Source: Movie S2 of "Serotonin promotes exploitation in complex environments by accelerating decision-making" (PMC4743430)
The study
The authors film freely crawling Caenorhabditis elegans as they come upon bacterial food after a period off food, and test what serotonin signalling and the serotonin-producing neurons do in this behaviour.

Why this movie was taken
It compares three genotypes meeting a single small patch of bacteria (OP50) on an agar plate. Three panels, labelled in the frames: left, WT (wild type); middle, tph-1(mg280), a mutant that cannot make serotonin because it lacks tryptophan hydroxylase; right, tph-1p::TeTx, a transgenic expressing tetanus toxin light chain in all serotonergic neurons, which blocks their vesicle release. There is no fluorescent marker: worms look dark, and the food patch is the faint textured disc on the grey agar. In the related scored assay about 20 animals shared a plate, so more than one worm may enter a view. Patch diameter is 700–800 µm; there is no scale bar. No clock is printed, and the frame interval and playback speed are not stated for this movie.

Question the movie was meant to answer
How do worms of each genotype move and behave when they encounter a small patch of food, and what happens to the patch?

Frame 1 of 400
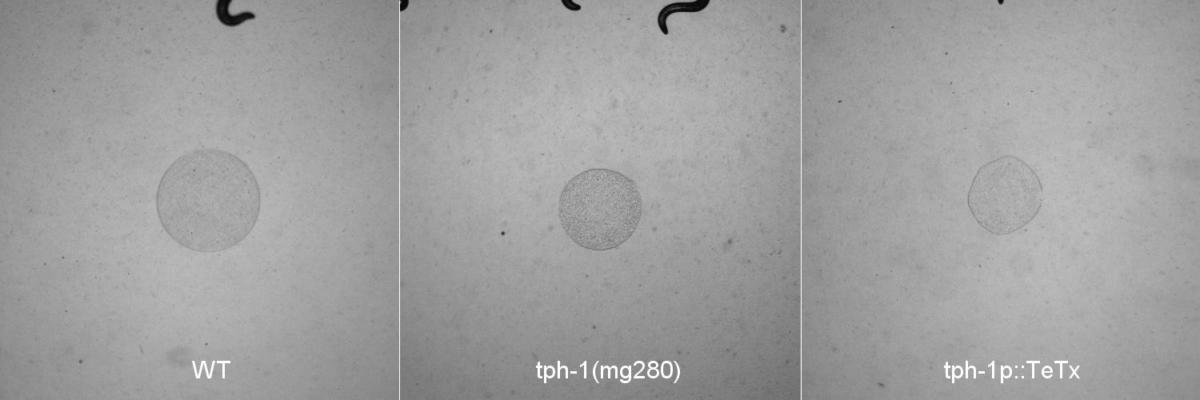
A fasted worm meeting bacteria has to switch from travelling to exploiting: it slows its body-bending wave, stays on the lawn and pumps food in with its pharynx. From earlier work, food-deprived worms slow especially strongly on food, and serotonin contributes strongly, though its loss attenuates the slowing rather than abolishing it [PMC9882198]. Key sources are the NSM neurons, whose endings reach the pharyngeal lumen and sense ingested bacteria, and the ADF chemosensory neurons in the head; the HSNs chiefly drive egg laying. Dopamine neurons that feel the lawn's texture give a separate, milder slowing.

The two manipulations cut at different levels. The tph-1 mutant lacks serotonin synthesis but its neurons can still release other transmitters, whereas tetanus toxin cleaves synaptobrevin and should block vesicle release of serotonin and co-transmitters alike. A difference between them would point to signals beyond serotonin.

For now the animals are still off food. One wild-type worm, parts of two tph-1 worms and only the tip of one TeTx worm lie at the edge of view, well clear of the bacteria. The patches show no tracks, so the bacteria seem undisturbed. They are unequal: the wild-type patch is about 0.8 of a worm's length across, the other two about 0.6, so simply crossing the wild-type one takes longer.

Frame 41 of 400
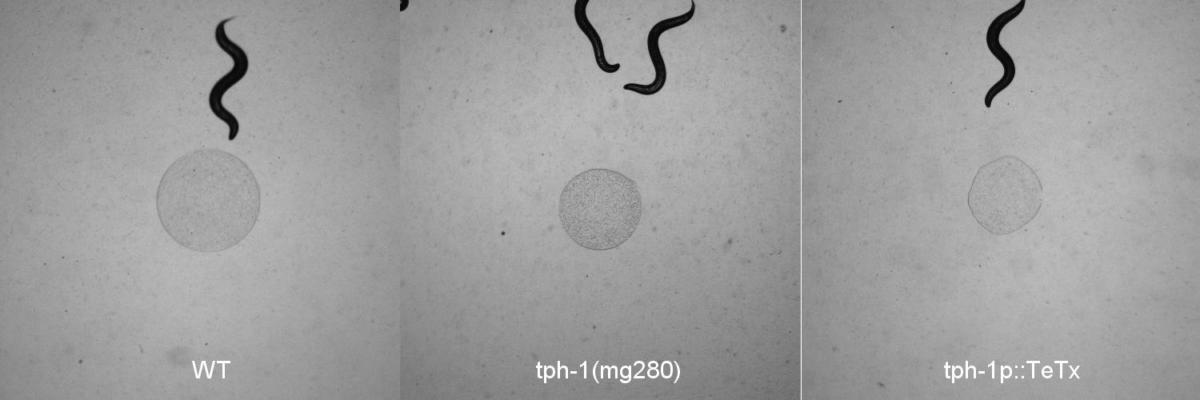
The worms of all three genotypes are still in their off-food travelling state. Each crawls forward by sending body bends from head to tail, which is known to need B-type cholinergic motor neurons contracting one side while GABA neurons relax the other. The TeTx worm keeps a regular wave and advances almost as far as wild type, so silencing serotonergic neurons has not obviously damaged the basic crawling machinery.

The wild-type head now lies just short of the rim, about a tenth of a patch diameter away, yet its advance has stayed fairly steady. Odours or CO2 may already reach its amphid neurons, but they have not visibly slowed it. That fits slowing that begins on contact or ingestion, still to be tested.

The two tph-1 worms gain less ground toward food, their heads swinging toward each other; oblique paths, possible mutual contact cues and unstated playback rates prevent a speed comparison. All three patches remain untouched.

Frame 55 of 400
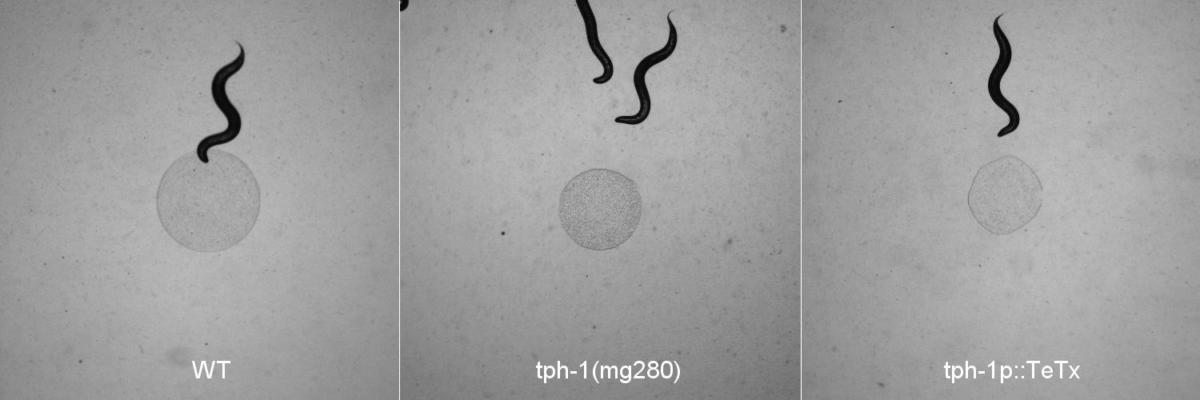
The wild-type worm has now met food, and its body wave carries it on without an abrupt stop. Its nose reaches the rim early in the interval, swings sideways along it while the tail keeps moving up, and only then dips just inside. First contact therefore hasn't halted it. The dopamine neurons' touch endings and the chemosensory neurons in the head could already be detecting the bacteria, but NSM would need bacteria in the pharynx, so its serotonin signal, if it depends on ingestion, has probably only just begun. Too little time has passed to judge slowing, and pumping can't be resolved.

Both other genotypes are still off food, so neither yet tests the response. The TeTx worm comes to about a third of a patch diameter away. All three leading worms now cover similar ground per frame, with tph-1 only about a tenth behind the other two, so no genotype starts with a large crawling deficit. The trailing tph-1 worm's nose nearly touches, or briefly touches, its neighbour and swings away with no obvious reversal, as an ordinary head swing could.

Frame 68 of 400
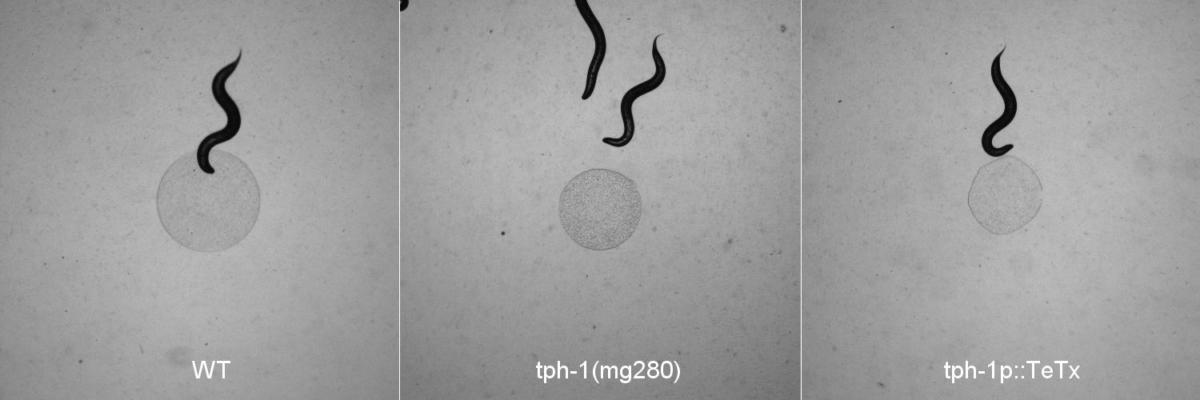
The wild-type worm has now slowed sharply while only its head is on the bacteria, the change expected as a fasted animal switches from travelling to exploiting. The stop is quick: within about eight frames of the nose crossing the rim, less than half of one crawl cycle in the mutants, the body falls to about 15% of its approach speed. The midbody bends hold their shape and the tail advances only slightly. The head slows too, to about a third of its earlier movement, but keeps edging inward and curling, so the animal isn't paralysed. Swallowed bacteria triggering NSM serotonin could do this; that serotonin is known to slow the trunk and the head alike, with MOD-1 among the main receptors [PMC9882198]. So short a lag also leaves room for earlier chemosensory or dopaminergic signals, and pumping remains unresolved.

The TeTx worm keeps its full wave up to the rim, where its head sweeps along the edge late in the interval, too recently to judge a response. The leading tph-1 worm is still crawling off food, about a quarter of a patch diameter away. No patch shows visible depletion.

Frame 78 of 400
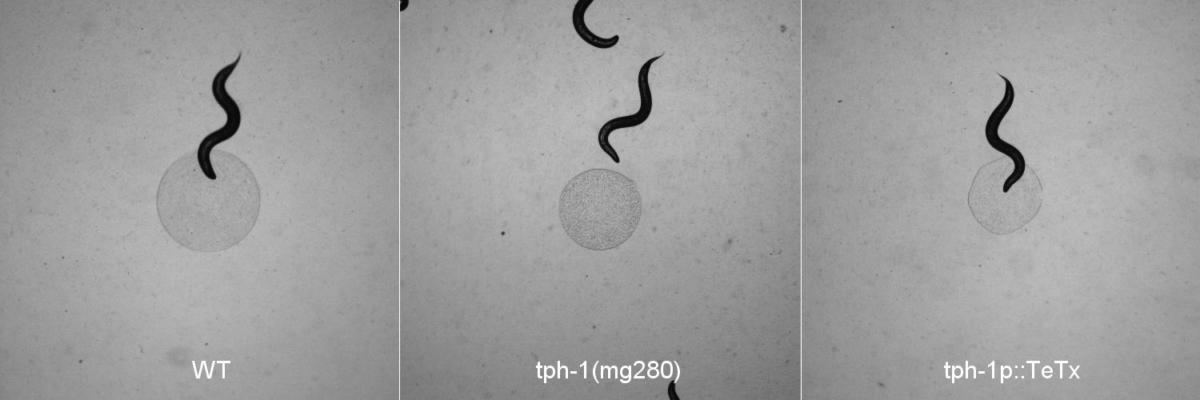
The TeTx worm now fails to slow where the wild type did: its body wave carries the head from the rim almost to the patch centre, and its tail keeps moving up behind. That fits serotonergic vesicle release being needed for the food-triggered brake. Intact dopaminergic touch sensing hasn't visibly slowed it, though a milder effect could be missed. With one animal, little time on food and unstated playback rates, a delayed response remains possible.

The wild-type worm stays almost stationary, its trunk bends fixed while the head edges slightly inward, so the slowing is sustained rather than a brief pause at contact.

The leading tph-1 worm keeps crawling off food to about a tenth of a patch diameter from the rim. Its neighbour backs away and then bends its head sharply, a reversal probably driven by AVA interneurons and A-type motor neurons. Since it hasn't touched bacteria, this is not a food response; it could be spontaneous or a delayed effect of the possible nose contact. No depletion is visible.

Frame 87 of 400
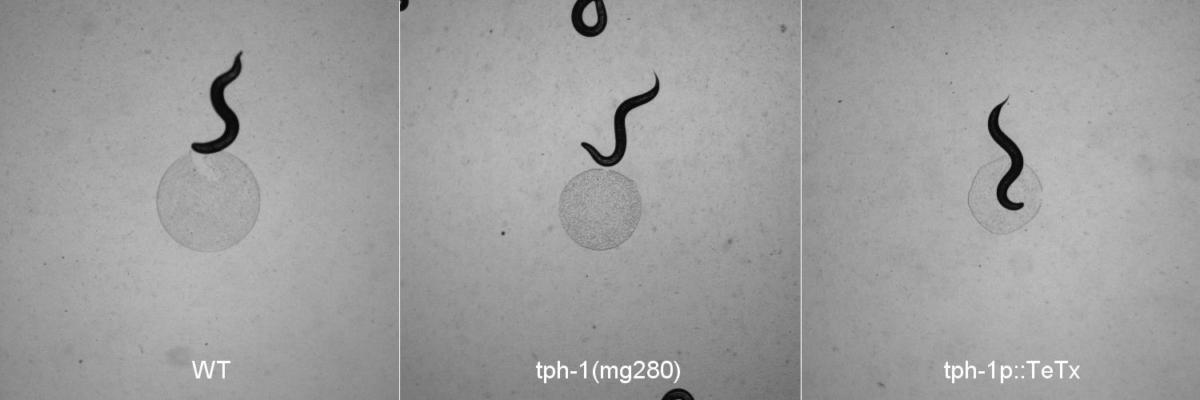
The wild-type worm interrupts its arrest with a short reversal. It stays nearly still for most of the interval, then abruptly slides backward as a whole, briefly faster than it had approached, drawing the head back to the rim and bending it sideways while the tail is pushed back and starts to bend. Backward command neurons such as AVA probably drive this. The withdrawal uncovers a pale gap where bacteria have gone, hidden until now beneath the head. The gap has the head's own outline, so bacteria may have been swallowed during the pause or lifted and pushed aside by the body; without visible pumping the two can't be told apart.

The leading tph-1 worm reaches the rim but isn't captured: its nose touches or grazes the edge, then curls away while its trunk wave and tail keep advancing. So brief a contact may have delivered little food, making it a weak test. Its neighbour coils tightly, as in a post-reversal omega turn, and a third tph-1 worm, entering at the opposite edge of view, also coils. Deep turns therefore occur here in tph-1 worms that have not touched this patch.

The TeTx worm still crawls steadily across its lawn, its head now bending sharply within it, so no delayed stop has appeared.

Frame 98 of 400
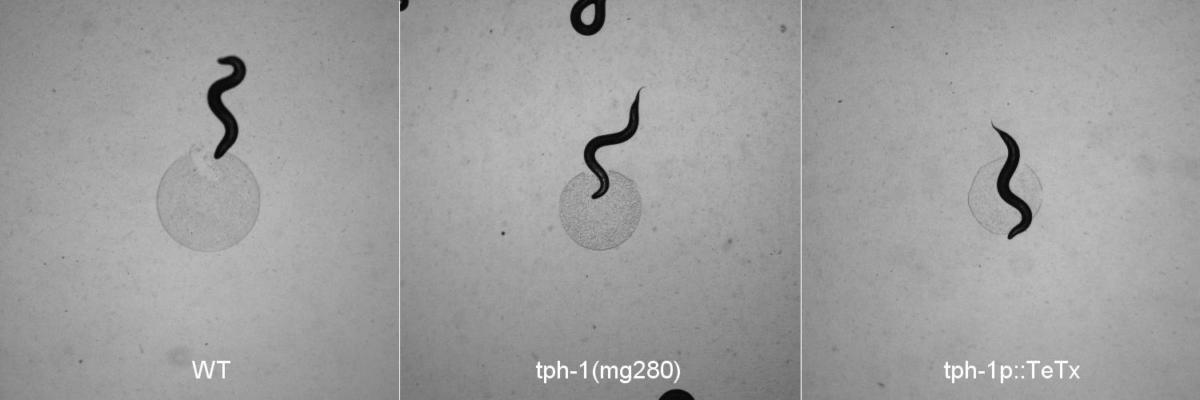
The tph-1 worm has its first substantial food contact and keeps crawling. After curling off the rim it brings its nose straight back, sweeps it along the edge and drives its head about a third of the way across the lawn, while its trunk wave and tail keep advancing at its off-food speed. The quick return suggests that it still detects the bacteria without serotonin, perhaps through chemosensory or dopaminergic neurons, though a normal head swing could do the same. So far it lacks the wild-type brake, but it has been inside only briefly.

The wild-type worm's reversal dies away early in the interval, leaving its tail bent onto a new path. It then settles again, even stiller than before, with only its nose on the bacteria beside the pale gap. Backward command neurons can thus interrupt the slowed state without ending it.

The TeTx worm crosses its whole lawn at undiminished speed, its nose reaching the far rim and slightly beyond, so bacteria are still not holding it. A pale strip begins to show beside its body, so its lawn loses bacteria even during a crossing without a pause.

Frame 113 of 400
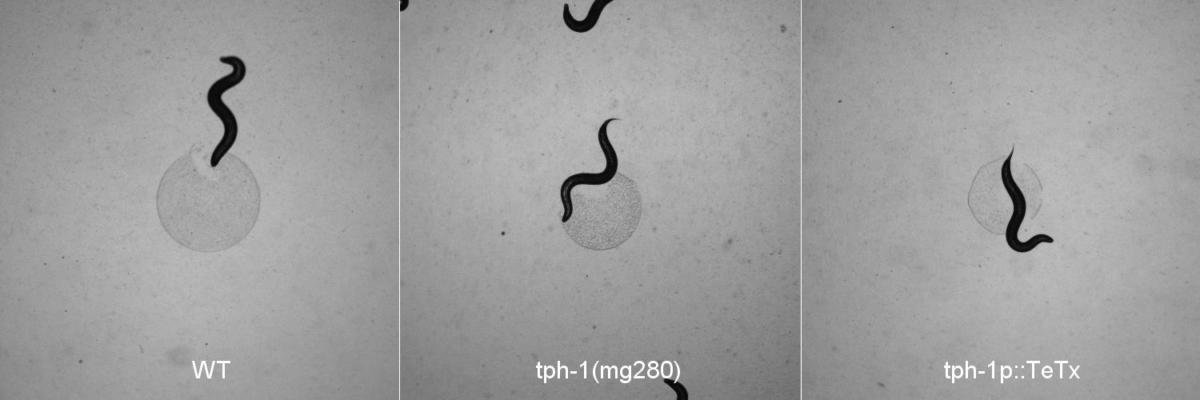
The TeTx worm now leaves food with its front end: its head crosses the far rim and bends sharply to one side on bare agar while the trunk and tail keep following. Leaving the lawn edge hasn't triggered a visible reversal, but the sideways bend could be the start of a turn back or only a deep head swing. Pale gaps widen on its lawn where its body has just been.

The tph-1 worm also keeps crawling, its tail advancing about three times farther than the wild type's nose. Its head sweeps out to the rim, then bends back and follows the edge, so its nose stays at the boundary. That weakly supports edge sensing without serotonin, possibly through dopaminergic or chemosensory neurons, although an ordinary undulation could produce the same path. The lawn is paler within its bend, perhaps from feeding or from bacteria being pushed aside.

The wild-type trunk stays nearly fixed while its nose edges into bacteria beside the pale gap. The brake therefore persists after its reversal and still permits small, slow head movements, which would bring fresh food to the mouth.

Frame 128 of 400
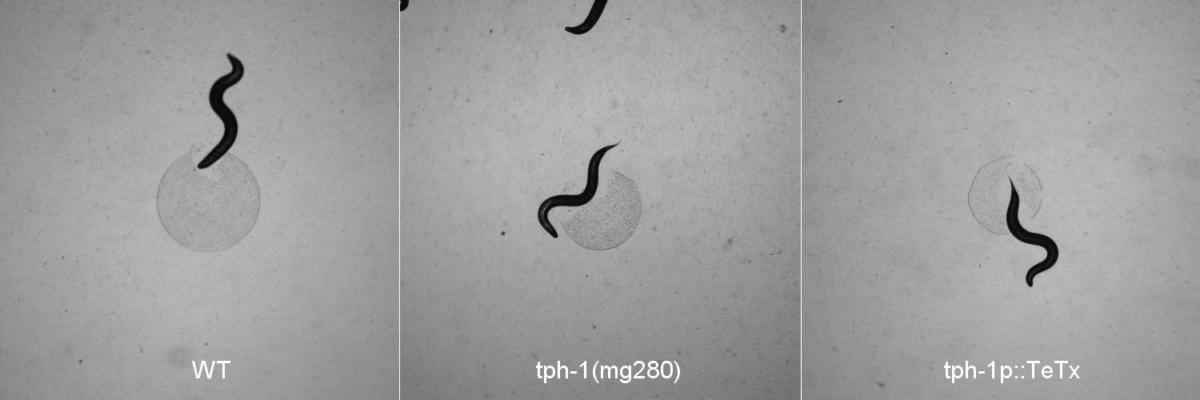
The tph-1 worm now carries its head off the bacteria without slowing: it swings outward over bare agar, then bends back to just outside the rim while its trunk wave and tail keep moving. My earlier "follows the edge" overstated its hold on food, since an ordinary undulation explains most of this path. As the trunk slides on, it uncovers a broad pale bite in the lawn, confirming real bacterial loss. Feeding may contribute, as pumping can persist without serotonin, but the gap lies along the body's path, so dragging could account for much of it.

The TeTx worm continues outward, most of its body now beyond the lawn and only its rear still on it. Its earlier sideways bend was therefore a head swing, not a turn back. Both manipulated animals still lack the wild-type brake, which doesn't yet separate serotonin from co-transmitters.

The wild-type trunk remains almost fixed while the nose sweeps sideways along the eaten gap, consistent with grazing its edge.

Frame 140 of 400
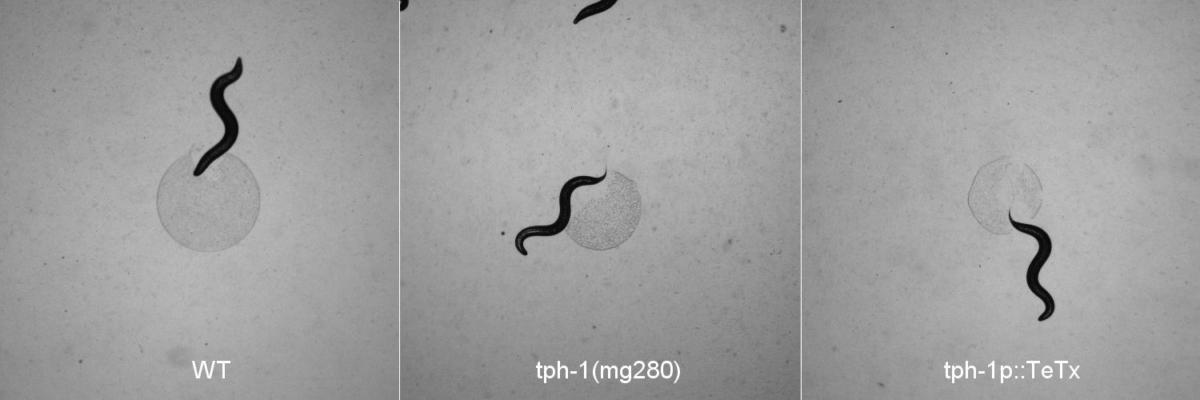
Both manipulated worms now abandon food within this view, completing what the missing brake predicts. The tph-1 head swings outward and keeps going over bare agar, carrying the front of the body away from the lawn while only the rear lies along its edge. The TeTx worm is nearly clear, with just its tail still inside the rim. Neither turns back as contact with bacteria ends, so edge sensing is not retaining them so far.

The TeTx worm's departure exposes most of a pale track through its lawn, showing bacterial loss without a pause. Because the track follows the body's path, sticking and dragging probably contribute, and feeding can't be separated out.

The wild-type worm creeps forward: its nose gains less than a tenth of a patch diameter, and its midbody advances at about a quarter of the other two worms' speed. Crawling worms slide through bends that stay put on agar, so this displacement, not the fixed bends alone, shows strong slowing with a weak forward drive, which brings the mouth to fresh bacteria.

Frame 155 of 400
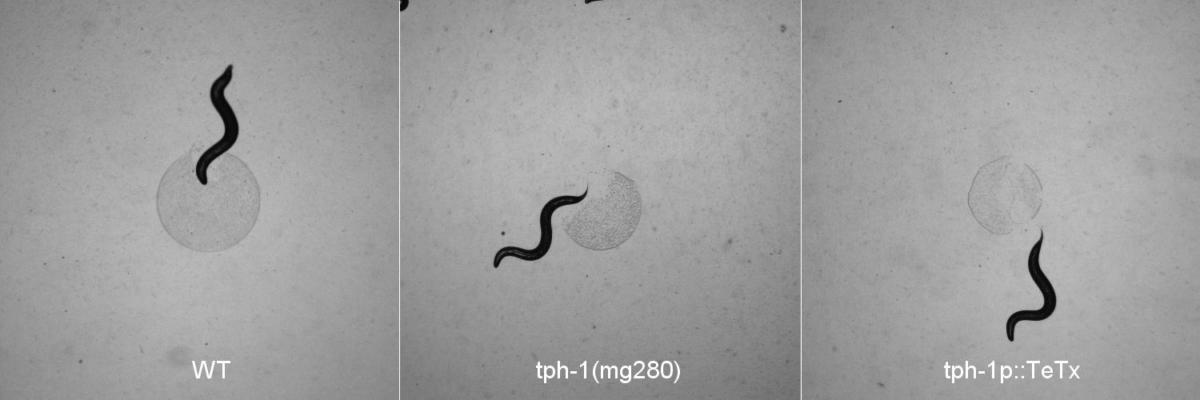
The TeTx worm has left the lawn completely and the tph-1 worm keeps leaving, so food has retained neither. The TeTx tail slides off the rim onto bare agar, while the head bends sharply to one side without recontacting bacteria. The tph-1 head swings one way and then the other as the body wave continues, leaving only its tail end beside the eroded edge. Neither slides backward, so backward or turning commands can't be invoked for either exit: these are forward runs, probably because no prompt serotonergic brake opposes the forward drive.

The wild-type worm stays on food, still strongly slowed but creeping. Its midbody advances at about a quarter of the others' speed, although its tail tip, which swings as it follows, makes the gap look smaller. The creep carries its mouth past the pale gap into fresh bacteria.

The departing tph-1 body exposes more of the pale bite, but this reveals earlier loss rather than showing new feeding.

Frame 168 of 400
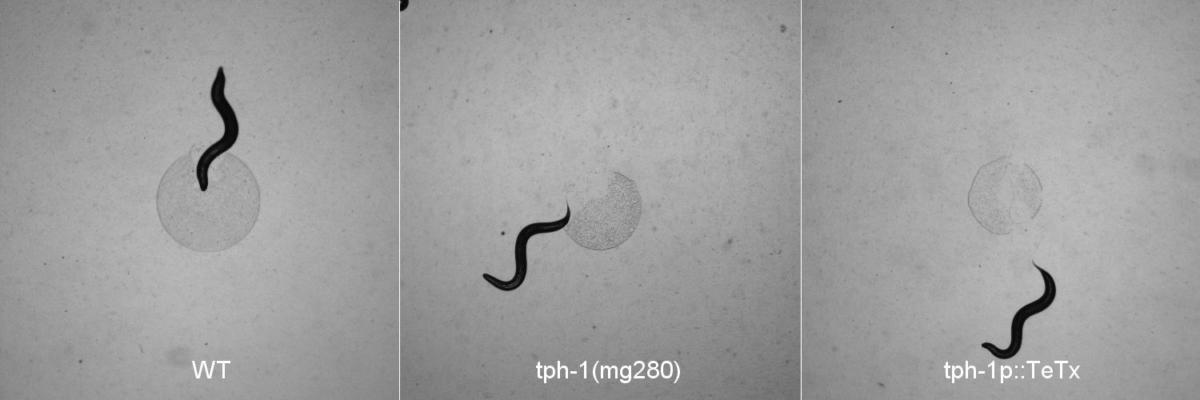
The wild-type worm remains held on its food, its forward drive a little weaker still. Its nose swings to one side and back but gains only about one-twentieth of a patch diameter, and its tail mainly shifts sideways with little forward progress; the body covers less than a fifth of the ground per frame that the mutants do. This fits an inhibitory signal, probably serotonin from NSM neurons as bacteria are swallowed, that damps propulsion. The head is damped as well, moving at roughly half its approach rate, but enough movement remains to shift the mouth between feeding sites. Pumping itself still can't be seen.

The tph-1 and TeTx worms keep running over bare agar, with tails advancing by roughly a fifth to a quarter of a body length. The tph-1 head makes a deep swing and a counter-swing, and the wave passes back normally; only its tail tip remains beside the eroded edge. Neither animal reverses after losing food, so local search isn't evident yet. The exposed gaps grow only where a departing body uncovers them.

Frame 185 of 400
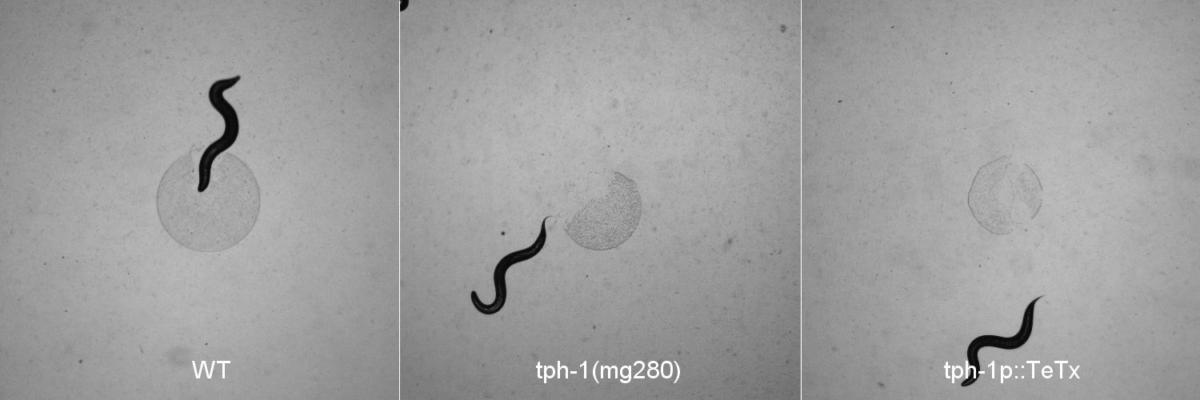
The wild-type worm stays in its feeding-compatible, low-propulsion state: its nose swings slightly to one side and back with no clear net advance, and the midbody bends hardly shift. Its tail, though, bends progressively sideways off the line of the trunk. The posterior muscles are therefore still active, and the brake is limiting effective whole-body propulsion rather than relaxing the animal. A weak backward bout might begin this way, but the nose does not retreat clearly, so a local posterior bend is as likely.

The tph-1 tail tip now clears the eroded rim, completing this worm's exit as the TeTx worm's was earlier. Both keep passing waves rearward, their tails advancing by about a fifth to a quarter of a body length. The tph-1 head ends in a deep hook, but the trunk continues forward, so this could be a large head swing or the start of a turn. Neither animal returns or reverses, and the exposed gaps look unchanged.

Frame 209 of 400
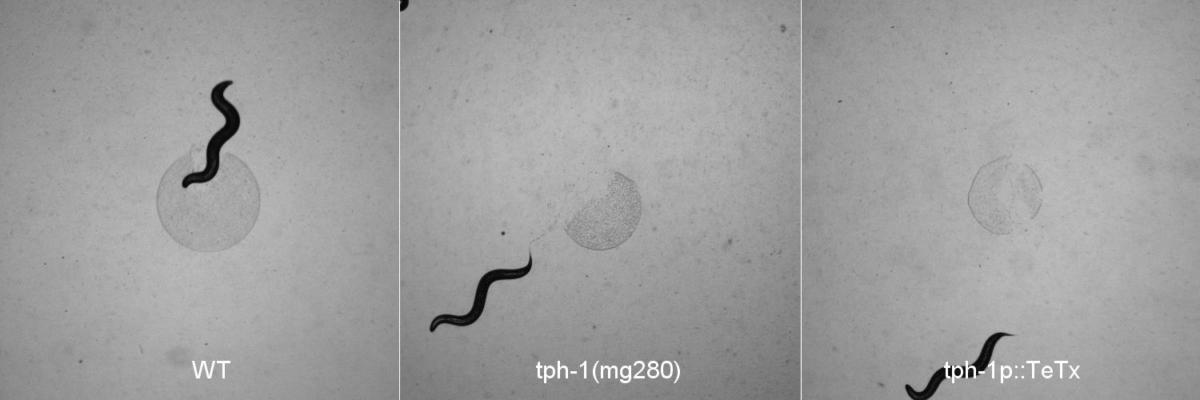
The wild-type worm stays in its feeding-compatible state, with the head more mobile than the trunk. Its nose swings sideways, partly back and out again, moving roughly a sixth of a patch diameter into intact bacteria beside the eaten gap. Its tail shifts by about a tenth of a body length only late in the interval, and no retreat follows, so the earlier tail bend was not the start of a reversal. This fits a brake that weakens forward propulsion but allows brief, small creeps while the head finds fresh food.

The tph-1 worm's deep hook unwinds into a counter-swing and passes rearward, so it was a head swing rather than a turn. Its tail and the TeTx tail both advance about a third of a body length over bare agar, and the TeTx head reaches the edge of view.

A faint trail now links the tph-1 tail to the eroded lawn, probably bacteria carried on the body. That strengthens dragging as one cause of this lawn's loss, without excluding feeding.

